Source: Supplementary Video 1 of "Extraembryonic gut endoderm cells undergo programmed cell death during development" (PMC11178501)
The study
The authors aggregate an mCherry-expressing mouse morula with GFP-expressing embryonic stem cells, both diploid. In the resulting embryos, cells of embryonic origin carry GFP and cells of extraembryonic origin carry mCherry. They use this to follow extraembryonic cells that enter the gut endoderm, a layer otherwise made by embryonic cells.

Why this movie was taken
It is live imaging of the first of two lineage-traced E7.5 embryos shown, with no mutation or drug treatment described. The embryo was dissected, positioned in Matrigel and cultured outside the uterus in rat serum and DMEM/F-12 at 37 °C with 5% CO2, on a confocal laser scanning microscope. Magenta is mCherry (extraembryonic origin); green is EGFP (embryonic origin). The movie opens on the whole embryo with a yellow box (scale bar 100 µm) and ends on a magnified view (scale bar 20 µm), presumably the boxed region. The printed clock reads 0 min in the first frame and 180 min in the last; the frame interval is not stated.

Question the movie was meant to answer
Where are the mCherry cells among the GFP cells, and how do they and their GFP neighbours behave over time?

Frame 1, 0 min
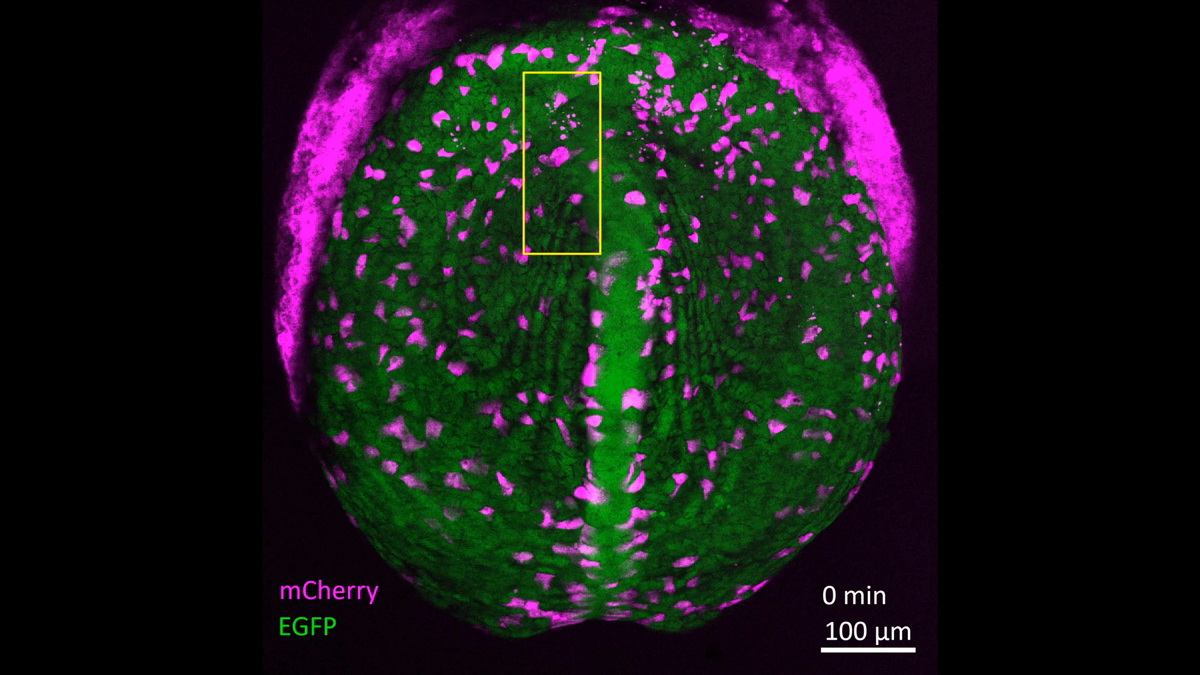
The outer surface of this E7.5 mouse embryo is its gut endoderm, an epithelium that will form the gut lining. In earlier lineage-tracing work, epiblast-derived definitive endoderm cells emerge during gastrulation and insert into the overlying visceral endoderm, dispersing that once continuous extraembryonic sheet. In this chimera mCherry and EGFP report ancestry rather than current cell fate, so a cell keeps its label even if it adopts its neighbours' identity.

That dispersal is already well advanced. mCherry cells sit singly or in small clusters within a mainly EGFP epithelium, whereas mCherry tissue remains continuous along the flanking extraembryonic region, probably the visceral endoderm of the future yolk sac. The bright EGFP midline band is probably axial mesoderm, the forming notochord, and mCherry cells line its edges, fitting endoderm displaced to either side.

Many mCherry cells are intact and angular, as expected of cells packed into an epithelium. Near one end of the midline, probably anterior, both the boxed area and the tissue across from it also contain small, round mCherry particles. These could be fragments of dying cells, perhaps inside EGFP neighbours, or shed debris; one time point cannot decide. The imaging will test whether mCherry cells persist, move or break up, and how EGFP neighbours respond.

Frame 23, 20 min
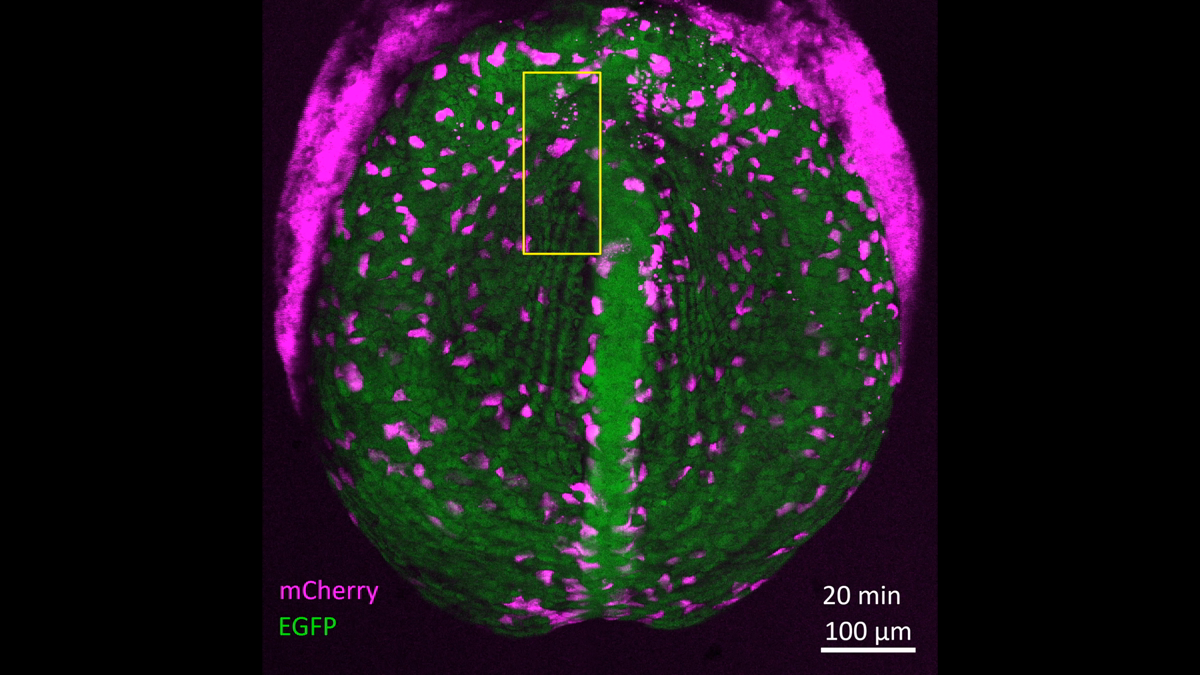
The anterior gut endoderm is already flowing toward the presumed anterior end. Over these 20 minutes mCherry cells in the box, along the midline and on both flanks shift about 11–15 µm that way, and nearby EGFP files move with them, while mCherry cells at the very front, in the lateral endoderm and at the yolk-sac border shift only a few micrometres. This gradient means the tissue between is shortening or turning inward. Neighbours keep their order, so mCherry cells are carried within a cohesive sheet rather than migrating freely or leaving en masse.

A minority seem to be breaking down. In the boxed area, the irregular mCherry cell above the particles now looks more broken up, and the particles persist close by, moving with the tissue. Small round bodies are also clearer among the mCherry cells along one side of the midline. Shrinkage into rounded pieces suggests apoptosis, but no death marker confirms it. Particles that stay with their neighbours are probably held in or between cells, as loose debris might drift away.

Several mCherry cells elsewhere dimmed, including a ragged one in the lateral endoderm; a focus shift across this curved surface could explain that, so fading alone does not show loss.

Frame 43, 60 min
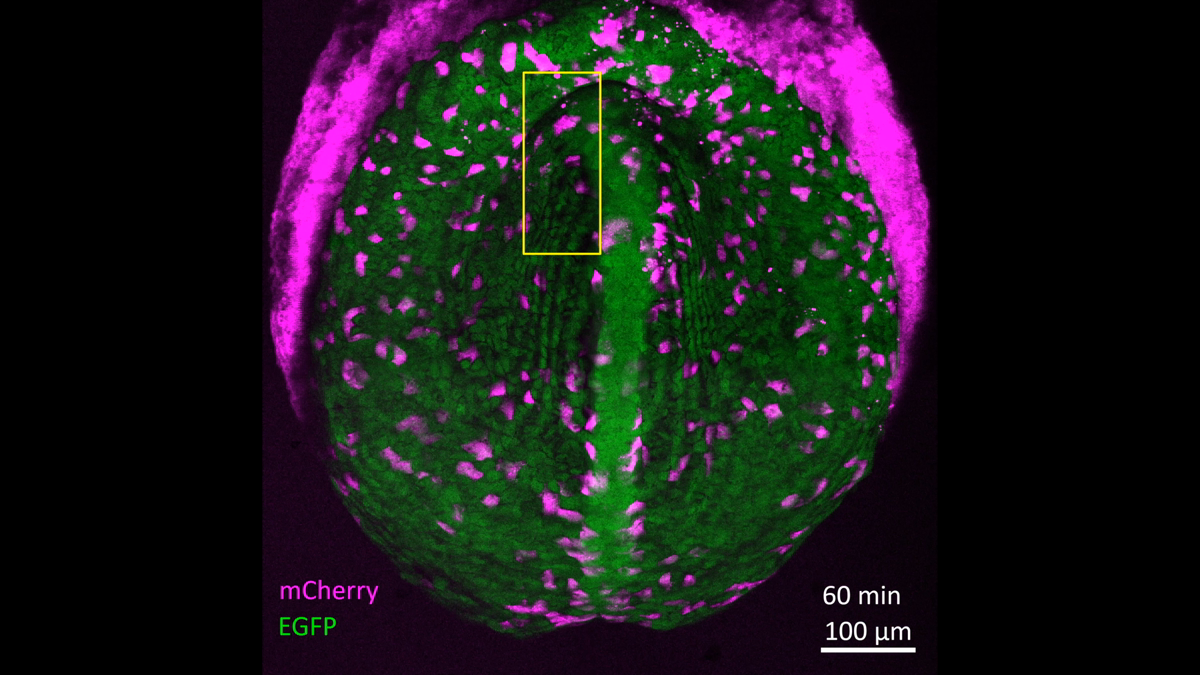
The endoderm is bending inward at the presumed anterior end, probably as the foregut pocket begins to form. A dark crescent, faint at 40 min, now curves around the tip of the EGFP midline. Midline mCherry cells and the intact mCherry cell in the boxed area have moved roughly another 25 µm toward it, at the pace of the first 20 minutes, while mCherry cells beyond the crescent hardly shifted. The tissue between is therefore shortening or folding out of the imaging plane, carrying both lineages along; tilting of the whole embryo is less likely, because the yolk-sac border stays put.

This complicates the fate of the boxed mCherry particles. Many are still present at 40 min, packed closer together, and fewer remain at 60 min, but they lay where the fold formed, so they may be tucked inside it rather than cleared.

Breakdown may not be confined to the anterior end. In the lateral endoderm, a ragged mCherry cell has small mCherry bodies beside it, but these were already there at 0 min, so they may come from an earlier dying neighbour rather than from this cell. Most other mCherry cells remain intact among EGFP neighbours, so any loss is selective so far.

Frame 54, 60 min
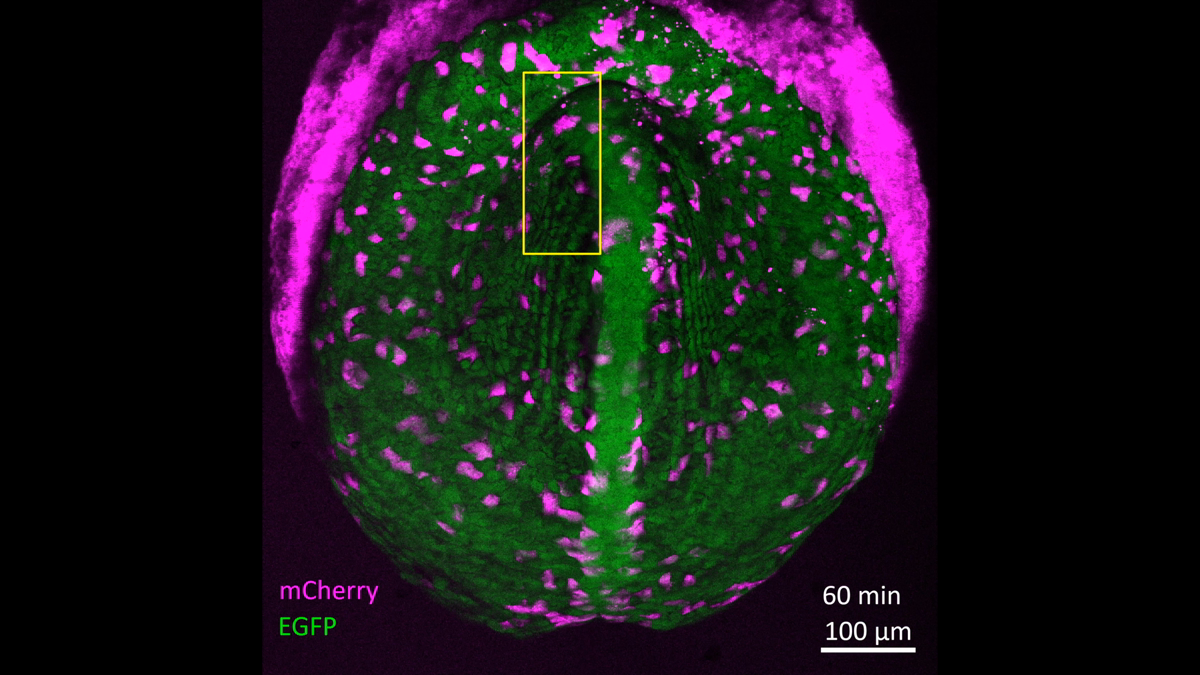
The endoderm shows no change here: the clock still reads 60 min and every cell keeps its place and outline, so this is the same moment held on screen, and it says nothing about whether cells are stable or the fold has paused.

The boxed region does show how varied the mCherry cells are at this moment. Bright, compact cells lie just inside the crescent, while deeper in the box, among EGFP cells, there is a faint, grainy mCherry patch. That patch could be a cell breaking up or its remains inside a neighbour, but a cell partly below the imaging plane would also look dim. A small group of round mCherry bodies also sits in the endoderm lateral to the box, among intact mCherry cells. If these are apoptotic fragments, breakdown is scattered among individual cells rather than confined to the fold. Only later time points can show whether they are cleared.

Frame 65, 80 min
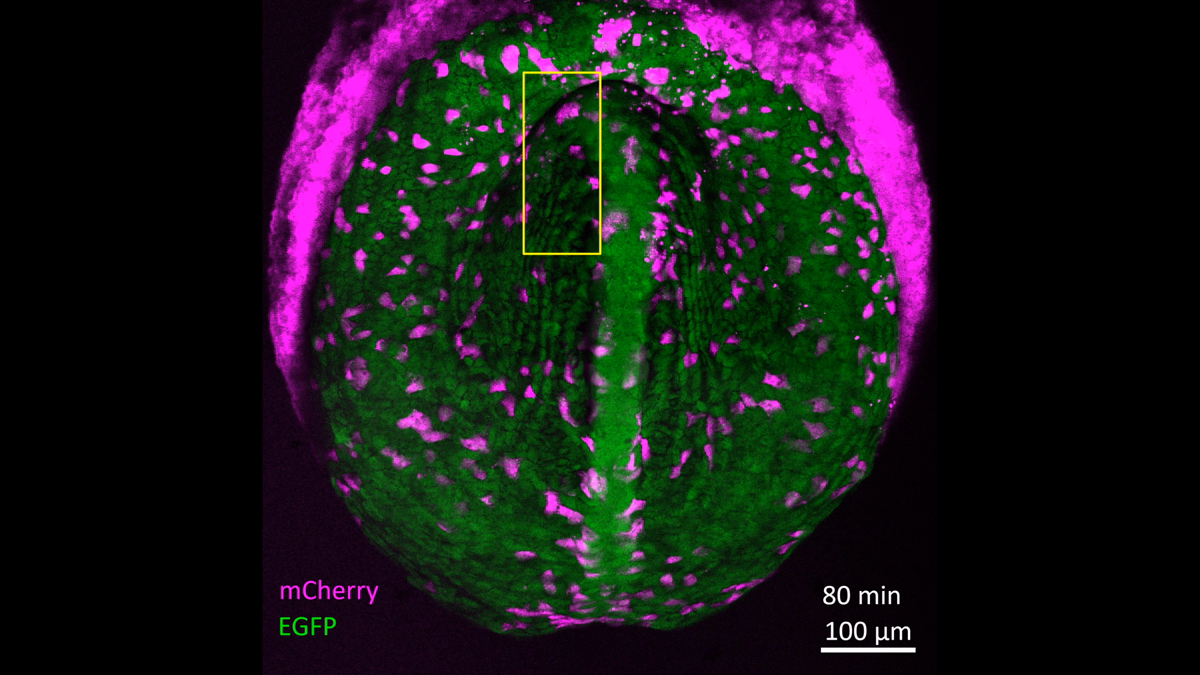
The anterior endoderm keeps folding as one two-lineage sheet. The dark crescent is deeper and reaches further along both flanks, while intact mCherry cells behind it, in the box and on the midline, have moved roughly another 10 µm toward it. Those ahead of it barely shifted, so the tissue between is still shortening or turning inward.

Inside the box, the faint mCherry patch has resolved into scattered small dots among EGFP cells, which strengthens the case for a cell breaking up. The dots travel forward with their neighbours, so they are probably held in the epithelium, perhaps inside EGFP cells, though membranes are not resolved well enough to show engulfment.

The fragments lateral to the box and beside the midline persist, so clearance, if under way, takes longer than 20 minutes. Around the ragged lateral cell, fewer bodies remain and the cell looks dimmer. Yet other lateral mCherry cells that were dim at 60 min are now bright and whole, confirming that dimming can reflect focus rather than death.

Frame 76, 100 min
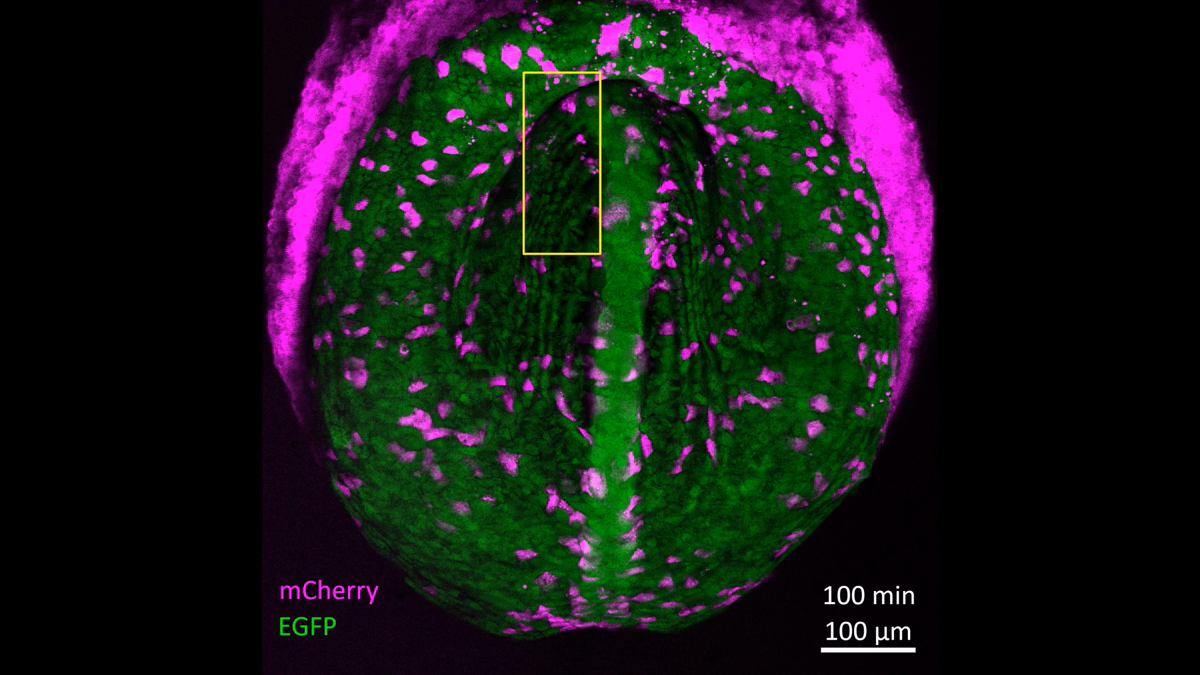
The anterior endoderm keeps folding at a similar pace. Intact mCherry cells in the midline and box have moved roughly another 10–14 µm toward the crescent, while cells ahead of it hardly shift. The crescent is also sharper along the flank across from the box, as expected if a pocket is deepening and its rim is spreading sideways.

Within the box, the small dots are fainter, and an angular mCherry cell near the midline now looks like several smaller pieces. This may be another cell breaking up, though tilting into the fold could mimic it. Fragments beside the midline persist, so breakdown products there outlast 40 minutes.

The ragged lateral cell has not been lost, which weakens the earlier suggestion that it was fragmenting. It now has a smooth mCherry ring around a dark centre at one end, perhaps a vacuole or engulfed body. A cell on the opposite side shows a similar ring. Near the midline, a compact mCherry pair now looks two-lobed. Two cells lay pressed side by side there at 40 and 60 min, so this is more likely a pair sliding past each other as the tissue elongates than a division.

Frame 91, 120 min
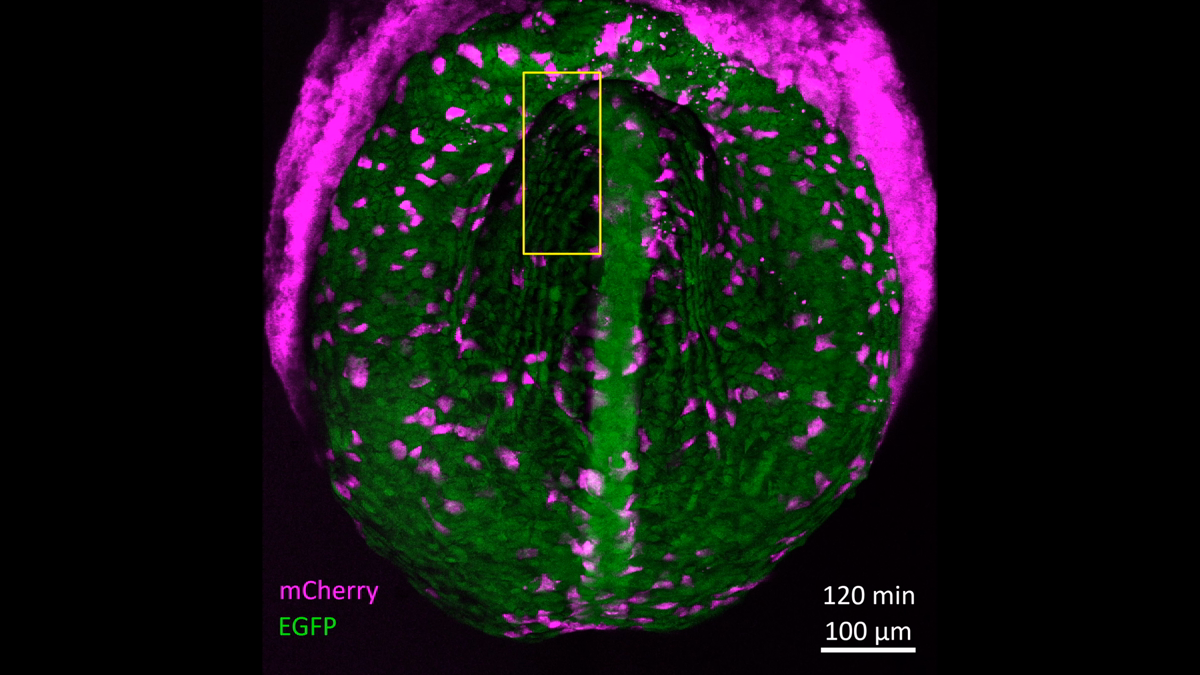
The anterior endoderm is still folding, at much the same pace as before: mCherry cells along the midline and in the box have moved about 9–11 µm toward the crescent, while those ahead of it have hardly shifted. The darker groove along both flanks suggests a deepening foregut pocket. EGFP cells between midline and flank lie in long files pointing toward the fold, probably because the sheet is being stretched along that axis, and they advance with the mCherry cells. The boxed mCherry pieces have moved forward with these neighbours, as expected if they are held in the epithelium.

The ragged lateral cell is now compact and angular, and its ring is gone. That argues against it dying; it may have closed a vacuole, processed an engulfed body or retracted a protrusion. The small bodies near it remain, so they may have come from another cell.

Beside the midline, the mCherry bodies are smaller but better separated and at least as numerous, next to cells that remain intact. That fits continued breakdown into finer pieces rather than clearance, although a change of depth could also bring more of them into view, and no engulfing cell can be identified.

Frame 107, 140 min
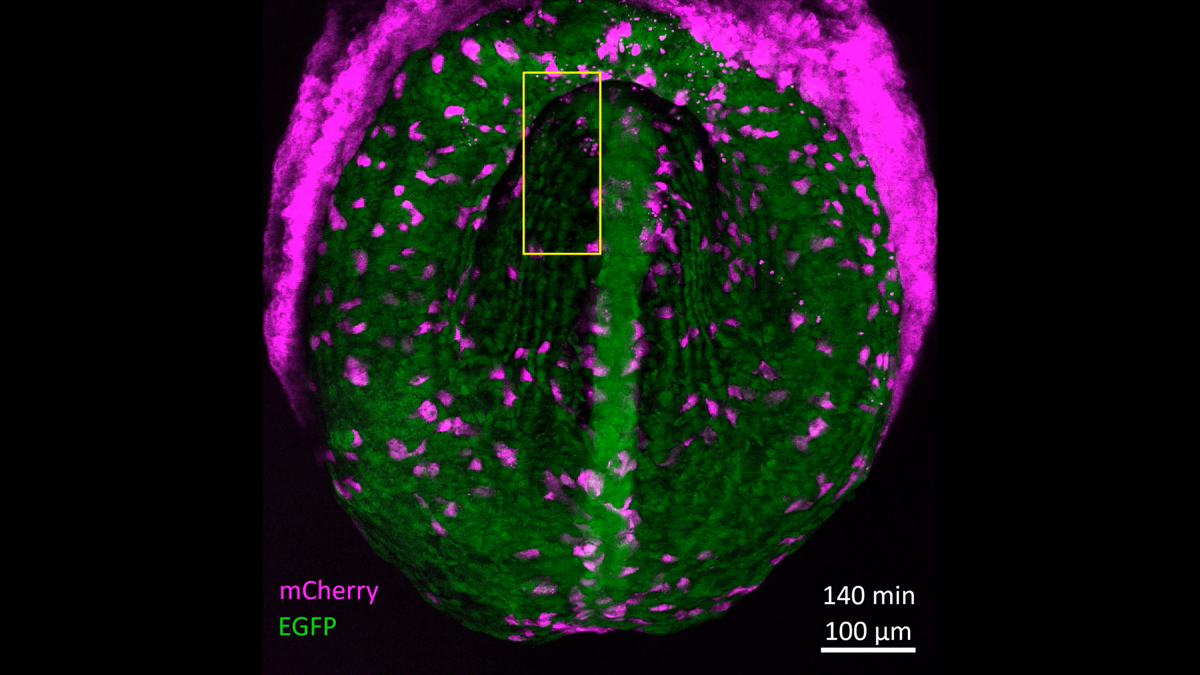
The anterior endoderm is still folding but has slowed: midline mCherry cells and those at the rear of the box advance roughly 5–9 µm, compared with 9–15 µm in each earlier 20-minute interval, while cells ahead of the crescent stay put. EGFP neighbours slow with them, so the whole sheet is decelerating.

Different mCherry cells are meeting different fates within this moving sheet. Inside the box beside the midline, the faint pieces are now a tight cluster of rounded bodies. This strengthens the case for apoptotic fragmentation over simple tilting, although whether neighbours hold the pieces remains unresolved. The fragments across the midline persist and move forward with the tissue, so clearance is slow or incomplete.

Behind the box, two mCherry cells that touched at 120 min are about 25 µm apart again with EGFP cells between them. They were separate, and as far apart, at 100 min, so they are not fresh daughters of a division; they met briefly as neighbours rearranged. Farther lateral, an irregular mCherry cell has rounded up around dark inclusions. Visceral endoderm cells of the yolk sac contain huge endocytic vesicles (PMC11498936), so vacuoles are the simplest explanation, with engulfed material, mitotic rounding or early death as alternatives.

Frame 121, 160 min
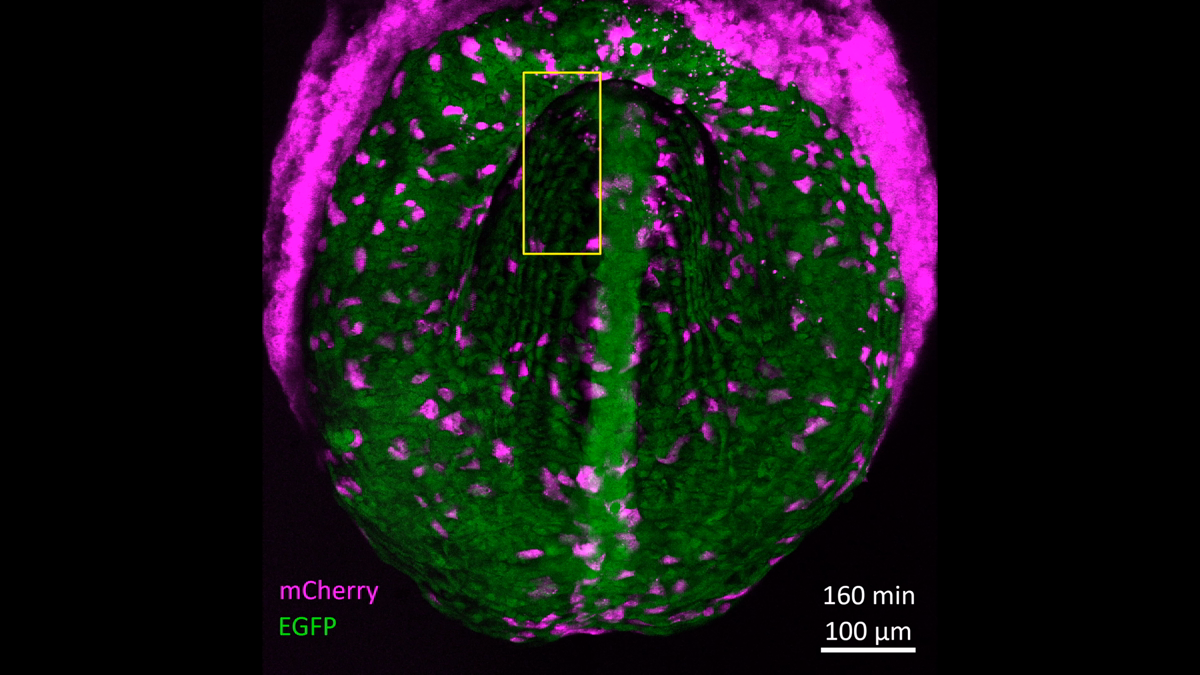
The anterior endoderm continues to fold slowly: mCherry cells in the box and along the midline advance roughly 3–9 µm. The groove darkens along both flanks, consistent with a pocket still deepening and taking both lineages with it.

The rounded lateral mCherry cell is bright and compact, and its dark inclusions are smaller though still present, which makes early death less likely. It may be emptying or dividing up large vacuoles, or processing engulfed material. Behind the box, a neighbouring mCherry cell has instead become dim and ragged around dark spaces. It could be starting to break down, but such shapes have proved reversible here. Farther forward, a curved mCherry cell now looks like two touching bodies, suggesting division or constriction.

The boxed cluster of mCherry fragments persists and travels with its EGFP neighbours. Across the midline, fewer bright fragments remain, which fits gradual clearance, although folding could hide some and engulfment by EGFP cells is still unresolved.

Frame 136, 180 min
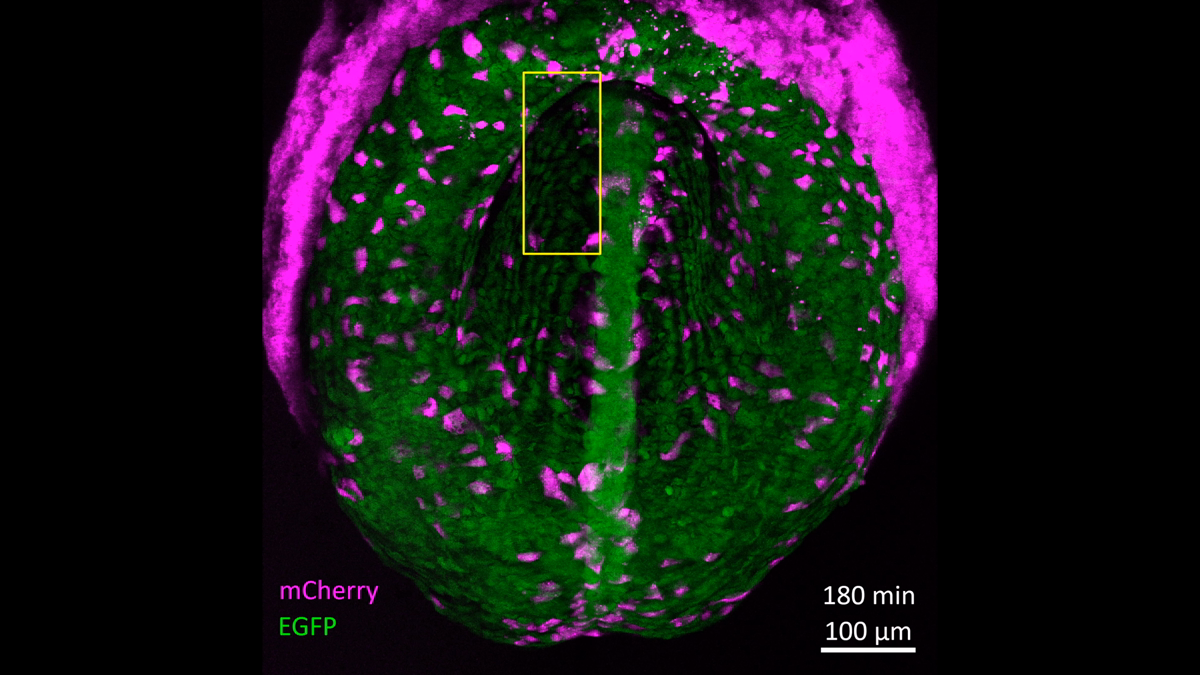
The anterior endoderm is still folding, now at less than half its early pace. mCherry cells along the midline and at the rear of the box advance about 3–6 µm toward the crescent, whose tip stays in place. The groove sharpens along the flank beside the box, consistent with a foregut pocket still deepening.

Within the sheet, the boxed mCherry fragment cluster is fainter and looser, and the fragments across the midline are smaller, now lying as fine dots against the EGFP band. Gradual degradation of dead-cell remains fits both, but the fold could also carry them out of focus. By contrast, the small mCherry bodies lateral to the box, present since 0 min in tissue that does not fold, are still there, so some remains outlast three hours. The dim, ragged cell behind the box has almost vanished, and another ragged lateral cell has faded; earlier recoveries make death uncertain.

Most mCherry cells remain intact, although one lateral cell now holds many dark vacuole-like spaces. Over three hours, extraembryonic-derived cells mostly persist and move with their EGFP neighbours, while a minority appear to fragment.

